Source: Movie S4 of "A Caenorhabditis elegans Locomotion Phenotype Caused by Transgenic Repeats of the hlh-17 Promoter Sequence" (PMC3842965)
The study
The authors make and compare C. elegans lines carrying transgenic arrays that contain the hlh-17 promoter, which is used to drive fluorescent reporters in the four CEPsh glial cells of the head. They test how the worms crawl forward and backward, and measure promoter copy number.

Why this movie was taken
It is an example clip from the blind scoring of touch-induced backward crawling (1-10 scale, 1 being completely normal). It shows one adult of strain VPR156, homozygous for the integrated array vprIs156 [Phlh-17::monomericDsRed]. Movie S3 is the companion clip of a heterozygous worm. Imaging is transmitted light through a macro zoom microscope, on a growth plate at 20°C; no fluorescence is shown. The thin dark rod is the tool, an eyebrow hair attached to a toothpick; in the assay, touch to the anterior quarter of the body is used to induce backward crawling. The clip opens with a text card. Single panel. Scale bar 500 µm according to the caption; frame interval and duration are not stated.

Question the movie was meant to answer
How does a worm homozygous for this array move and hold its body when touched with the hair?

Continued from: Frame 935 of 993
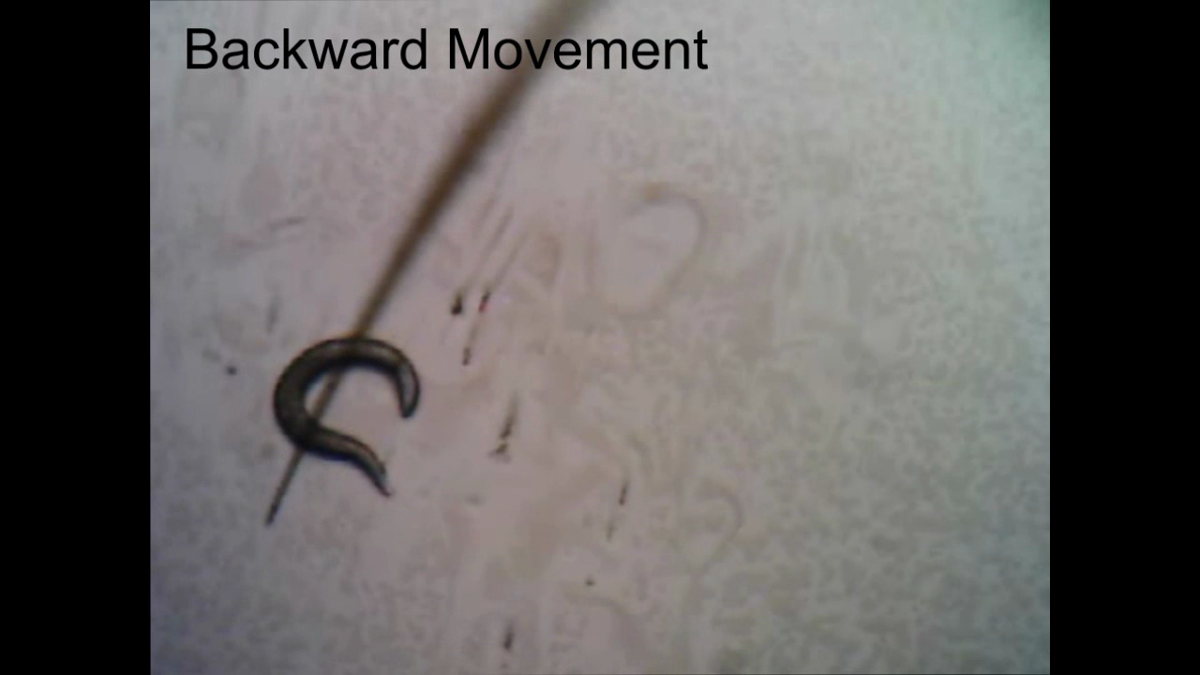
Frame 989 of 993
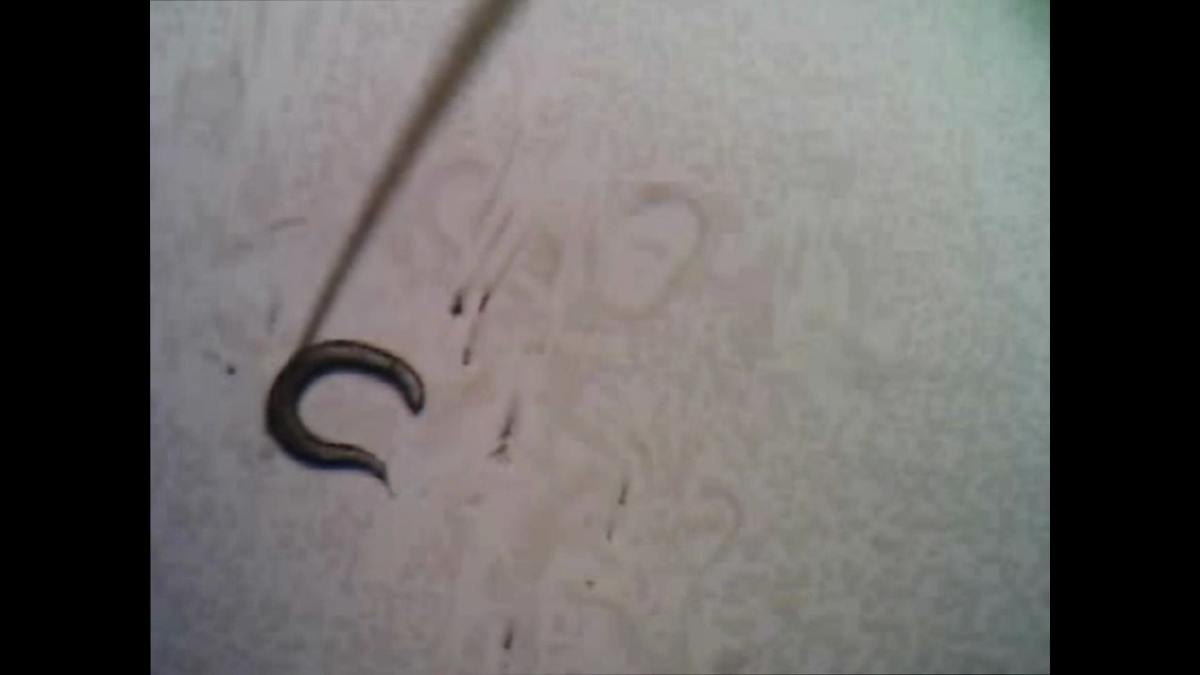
The worm does not resume backing when touched again, and still lies in a C, at most edging forward. It lies still until the hair comes into sharp focus across its midbody. The outer curve is then pushed about 4% of body length and stays displaced by about 3%, so force reaches the cuticle this time, unlike at the uncertain approach before. As the hair lifts, the tail is drawn in slightly and the head advances by perhaps 2-3%. That hints at weak B-type motor drive, though elastic recoil could do the same.

Contact near the border of the ALM and PLM fields may have sent conflicting commands, and repeated touches may have habituated the response. The worm may also be in the turn that often follows a long reversal, and in wild-type worms touch signals delivered during a turn are less likely to evoke backing [PMC10617738]. This is therefore not a clean failure of anterior touch.

So far the worm can initiate and propel reversals, but its bending stays biased to one side: a late or shallow opposite bend lets the body curl as it backs, and the second reversal stalls in a C. That probably contributed to the severe score; its cause cannot be resolved here.

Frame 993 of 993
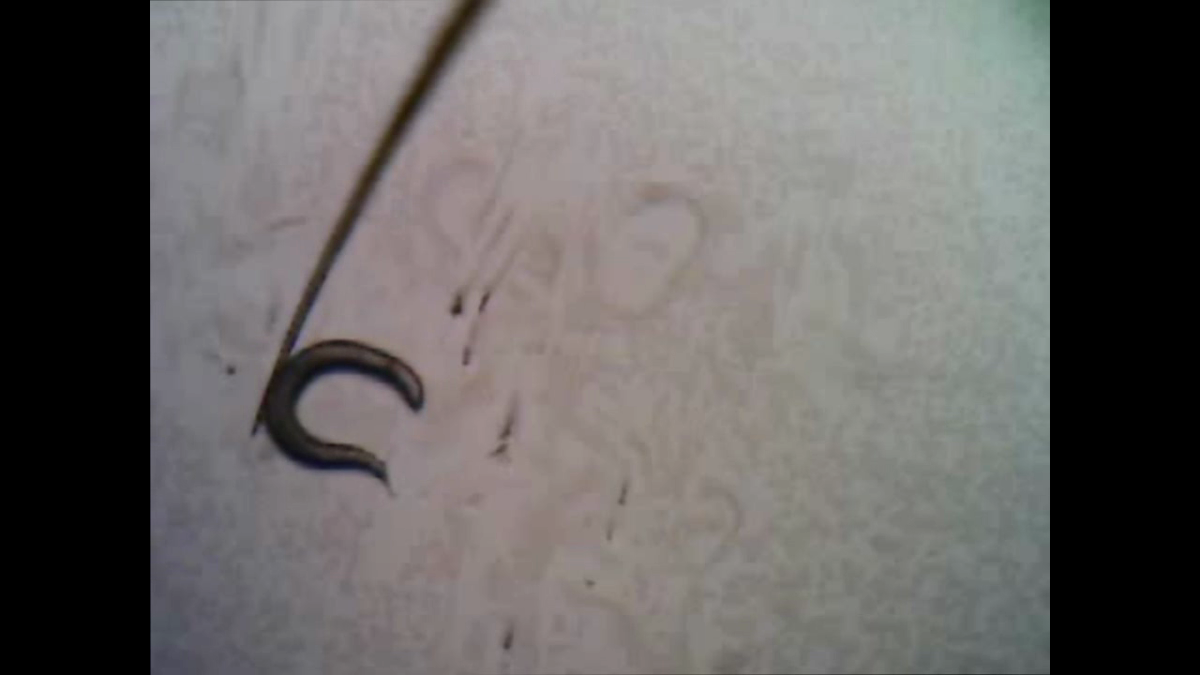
The worm stays in its C and does not visibly respond before the clip ends. The hair is blurred for most of the interval, then comes into sharp focus along the outer side of midbody only in the last two frames. The head, outer curve and tail tip keep their places, and the cuticle is not clearly dented. If the hair is pressing, it lies near the border of the ALM and PLM fields, but the record stops too soon after contact for a new command to have reshaped the body. This stillness is therefore not evidence of touch insensitivity.

The slight forward edging I suggested last time does not continue, which leans toward elastic recoil over B-type motor drive, though four frames are few. The slight outward tail bend also persists without moving headward, so there is no sign that the stalled reversal is restarting. My reading of weak or late opposite bending during backing rests on the earlier reversals and is unchanged.

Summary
C. elegans crawls by bending alternately to its two sides. B-type motor neurons send waves tailward to advance and A-type send them headward to reverse. After the title card and a touch on the posterior half (271), this worm backs with working traction (361-489), even without the hair on it. Its first opposite tail bend is deep (361-459), but the next tail bend winds into a tight curl (491), and no opposite bend follows. By 543 one same-sided curve occupies about half the body and brings the tail almost against its side. The hair drags the loop and the worm switches to forward crawling (547-573); by 643 it has unwound into a shallow S. It then slows and its neck hooks. A rapid tailward shift (719-723) was probably drag by the hair.

A second sustained reversal (763-853) begins shortly after a touch just behind midbody; the hair crosses the neck only once backing is under way. It outlasts contact (881), then slows as the body closes into a C, with a late, shallow outward tail bend (927). The worm stays curled, with little movement, through further hair approaches to the end (935-993). The motor neuron assignments come from other work.

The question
The movie answers the posture part well. The homozygote can reverse and push itself backward, but it curls toward one side as it backs, because the opposite tail bend fails to follow in time (491-543) or comes late and shallow (881-927). Its overall head-to-tail curve lies to that same side in every unobstructed posture measured, by 10 to 212 degrees, whereas the companion wild-type and heterozygous clips swing both ways. Forward crawling alternates better and opens the loop (573-643), though it also slows with a hooked neck toward the same side (719-763). The companion captions describe the scored defect as ventral coiling, so the 8 fits this posture, although the ventral side cannot be identified independently here. Touch responses are less clear: no clean anterior touch preceds either reversal, the hair was often blurred or dragged the body, and some contacts lay near midbody. Single worms cannot link the posture to array dose, CEPsh glia or promoter copies.

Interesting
1. Both backing bouts end curled toward the same side (491-543, 927-993), as do the early head hook (361) and the forward neck hook (719-763), without a visible roll. This suggests a standing dorsoventral imbalance in muscle drive or inhibition that backing exposes. In otherwise normal worms, activating the DD neurons that relax dorsal muscle causes a ventral turn [PMC3614513], so excess dorsal or deficient ventral inhibition would fit. Confidence is moderate for the bias and low for the mechanism. Confirm the vulval side at higher magnification, score coil direction in many worms, and image calcium in dorsal and ventral muscle.

2. The tail loop forms during backing and opens during forward crawling (543-643), so its muscle is not locked. The fault may lie in A-type drive or its posterior timing. Confidence is moderate, though forward crawling also slows. Track curvature in both directions, and activate AVA optogenetically to bypass touch.

3. Late touches on the C bring no renewed backing (935-993), and crossings of the tail and posterior body bring no clear burst of speed (643-731). Habituation, weak contact or limited motor output could explain both; for the C, wild-type worms also suppress touch-evoked reversal while turning [PMC10617738]. Confidence is low. Deliver calibrated, well-spaced touches during straight forward crawling while imaging ALM, PLM and PVC calcium, alongside wild-type and heterozygous worms.

